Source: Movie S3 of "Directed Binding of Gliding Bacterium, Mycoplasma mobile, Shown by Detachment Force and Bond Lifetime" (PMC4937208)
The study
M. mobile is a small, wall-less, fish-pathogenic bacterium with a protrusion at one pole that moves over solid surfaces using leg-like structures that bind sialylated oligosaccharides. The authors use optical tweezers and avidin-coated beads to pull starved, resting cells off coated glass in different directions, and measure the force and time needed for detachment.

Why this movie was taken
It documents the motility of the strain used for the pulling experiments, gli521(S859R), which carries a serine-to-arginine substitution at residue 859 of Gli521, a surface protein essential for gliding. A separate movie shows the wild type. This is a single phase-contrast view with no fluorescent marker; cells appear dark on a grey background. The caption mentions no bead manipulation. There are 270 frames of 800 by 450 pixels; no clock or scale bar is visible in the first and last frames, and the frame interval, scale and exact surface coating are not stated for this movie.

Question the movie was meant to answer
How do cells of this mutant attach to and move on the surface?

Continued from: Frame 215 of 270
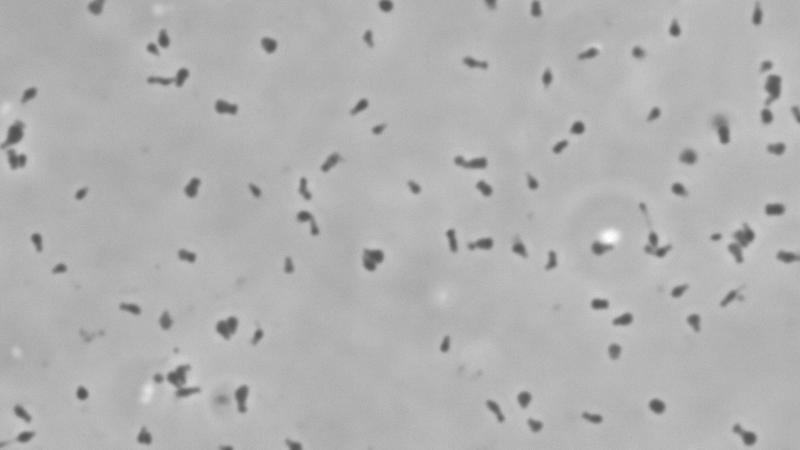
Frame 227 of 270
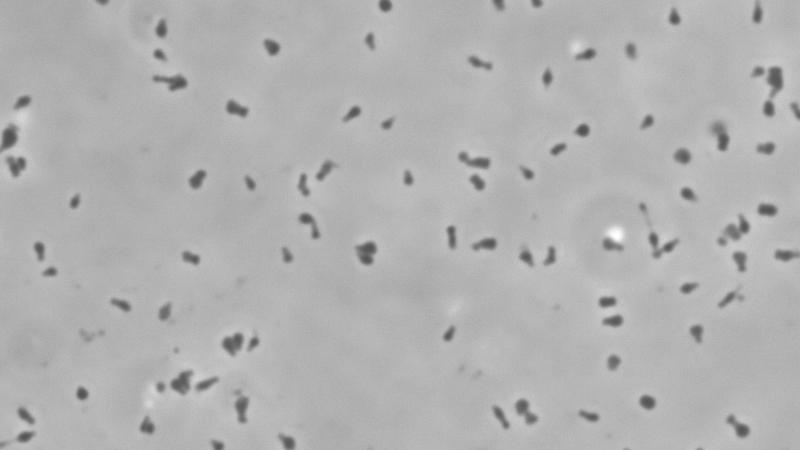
The mutant now gives its best case for a cell from suspension beginning to glide. The round cell near the upper right stays dark and in focus, and its erratic steps have given way to steady travel in one direction at close to the pace of nearby singles. Its feet have probably caught the glass and begun pulling, although slow drift close to the surface is not excluded.

Opposed pulls finish separating the compact right-hand cluster: its lower cell slides clear, again without recoil, while a small single arrives against the two partners. At the lower left, an elongated cell swings and glides steadily out of its cluster until a gap opens, staying sharp, so its own feet are probably doing the pulling.

Another suspended cell nearly reaches the surface. Beside a downward-gliding cell it darkens and sharpens against that cell's flank, then fades at its rear as the glider moves on. It probably brushed the glider without its own feet catching the glass.

One arrival at the long-tailed cell now extends away from the junction, while the body stays fixed. The glider with the blurred cell at its rear still tows it. Elsewhere two small cells meet below mid-field, and the upper-left pair folds together.

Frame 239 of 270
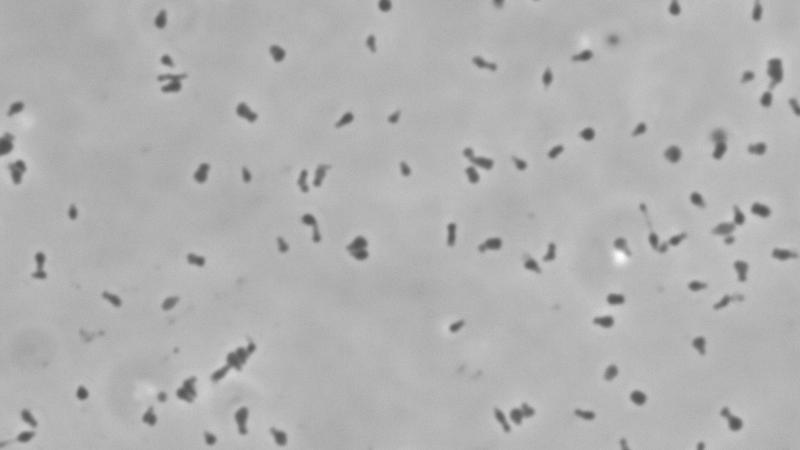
The mutant's gliding hands one cell from one cluster to another. At the lower left, the elongated cell that pulled free keeps advancing lengthwise until its end meets the next cluster, the fast heart-shaped pair and its companion, forming a chain. Both sides make steady progress to the point of contact, so intersecting paths suffice and no attraction is needed. Two cells at the left edge also close into a column, while the folded upper-left pair slides apart sideways into parallel cells.

In the right-hand cluster, the middle cell turns nearly crosswise and the small arrival slips beneath it. The middle cell stays paler, so it is probably tilted and swung by its neighbours.

The bright object crosses the flask-shaped cell beside it, paling it only while they overlap; the cell keeps gliding neck-first along a curve at the usual pace, indifferent to the suspended material. Near the upper edge, the small suspended cell drifts and blurs again. The round cell near the upper right keeps advancing, the tow continues, and the long-tailed cell remains fixed.

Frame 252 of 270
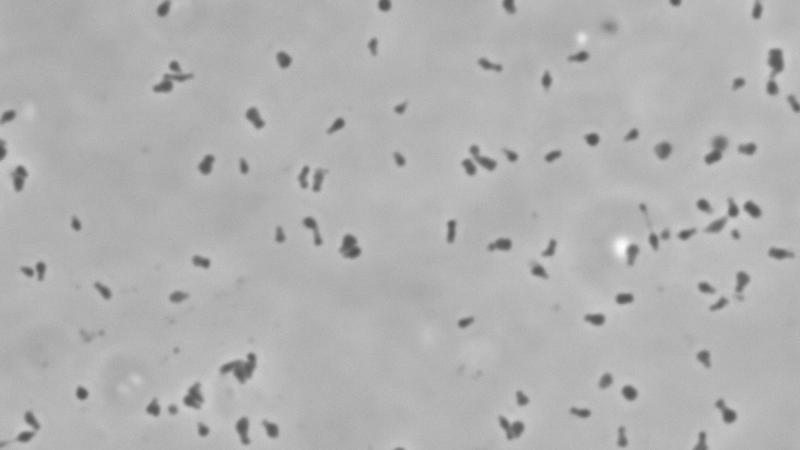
The round cell that came down from suspension near the upper right keeps advancing in focus at about the pace of nearby singles and now shows a slightly lobed outline. Sustained travel in one direction strengthens the case that its feet have caught the glass and are pulling, although slow drift close to the surface is not excluded.

Attached cells keep remaking contacts. The two arrivals leave the fixed long-tailed body: the smaller parts from it, while the other glides toward the right-hand cluster. There, the small arrival separates and the middle cell swings oblique and darkens, so its tilt was probably reversible. The lower-left chain folds as its elongated cell swings crosswise, and the left-edge column opens until its cells part.

Beside the bright object, the flask-shaped cell continues along its curve, neck leading, so one machine can turn a cell steadily as well as drive it straight. In other work the leg stroke is slightly tilted from the cell axis [PMC6935860], which may contribute. The tow continues, its blurred passenger darkening, probably closer to the glass.

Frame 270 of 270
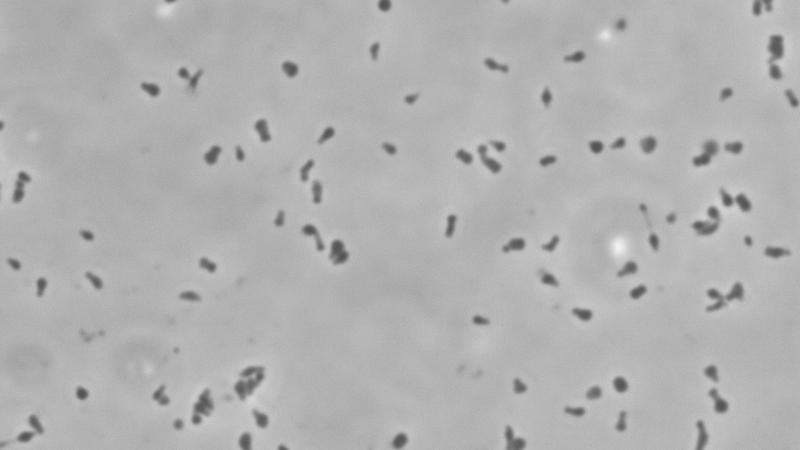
The mutant's gliding is still continuous as the movie ends, and it passes a cell from one group to another. The glider that left the long-tailed body pushes into the right-hand cluster and slides alongside its middle cell. A third member swings in, and this new trio parts from the two remaining cells. In mid-field, likewise, one cell leaves a trio as a single joins it. The parallel upper-left pair slips into a staggered column, and the lower-left chain folds into a compact loop.

The round cell near the upper right keeps advancing in focus at its neighbours' pace, strengthening the case that its feet have caught and are pulling. The tow continues, its passenger still blurred.

Over the whole movie, S859R leaves the legs able to bind, pull and release repeatedly. The long-tailed cell never travels, but it is not inert: after an early swing its tail's far end held still while the body crept head-first, drawing the tail out by about a third, so its legs probably pull against a tether. Singles cover little more than half the wild-type distance per frame. Unless the frame intervals differ, that means slower gliding; changes in force or detachment need the pulling measurements.

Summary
*Mycoplasma mobile* glides on Gli349 legs that, from other work, catch sialylated oligosaccharides, pull and release, with Gli521 thought to pass on the force [PMC6068192; PMC6935860]. The frame interval is unknown, so times are frame numbers. By frame 20 many Gli521(S859R) cells were gliding tapered end first in different directions, and they kept the same pace to frame 270: about 0.046 body lengths per frame for tapered singles. The large flask-shaped cell went neck-first from the left-centre to the left edge between frames 1 and 203. A heart-shaped pair (from frame 1) and one rod-shaped cell ran about 1.7 to 1.8 times faster than the singles.

Gliding repeatedly made and broke cell contacts. Groups folded, hinged and sheared; the left-hand cluster slid apart over frames 138–165 and the right-hand cluster over 203–227. A tilted cell blurred and refocused while touching neighbours (71–98). A round cell came down from suspension and travelled steadily from about 212. Two tailed cells and two round cells hardly moved.

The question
The movie answers this in part. It shows clearly that most mutant cells stay in focus near the glass and glide steadily, nearly all tapered end first (28 of 30 isolated cells measured), singly or in changing groups. S859R therefore does not abolish binding, pulling or release. In the wild-type movie, cells of the same apparent length cover about 1.8 times more distance per frame, while a similar few per cent of cells stay still. If the frame intervals match, which is not stated, the mutant glides at a little over half the wild-type speed. Attachment itself is seen less well: capture is inferred mainly from one cell (about 212–270). No clear detachment is seen; a small cell that blurred near the top (from 165) had come from suspension and kept diffusing. Binding force, sialic-acid dependence, and detachment force or time under directed pulling are not tested; the tweezers experiments must answer those.

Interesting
1. Tail anchoring. The central tailed cell swung during the first 40 or so frames. Its tail tip then held still while the body crept head-first, and over the movie the span from tip to body grew from about 1.6 to 2.2 body lengths. The second tailed cell, at the lower left, also crept head-first by about half a body length. The tail is probably a membrane tether that the legs are drawing out. The lengthening is measured; the anchor is a guess. Cutting the tail with a laser, or adding free sialyllactose, would show which end holds the cell.

2. Unequal speeds. The heart-shaped pair held 1.4 to 1.5 times 1/18 of a body length per frame, nearly the wild-type figure, even with a third cell attached; the rod-shaped cell was similar. S859R alone therefore does not set one ceiling for speed. More working legs, aligned machines or cell-to-cell differences could explain it. Counting labelled Gli349 in fast and slow cells would separate these.

3. Yielding contacts and towing. Clusters shear without visible recoil, suggesting weak, slippery adhesion between membranes, yet one glider led a blurred passenger from about frame 33 to 270 and another did so from frame 1 until it left the field near 150, both about a fifth slower than singles. Blurred passengers also appear in the wild type, so this is not peculiar to the mutant. Whether passengers are poorly bound neighbours or incompletely divided daughters is open, since depth is inferred from blur. Interference or TIRF imaging of labelled membranes would measure contact with the glass, and sialidase would test whether feet bind neighbouring cells.

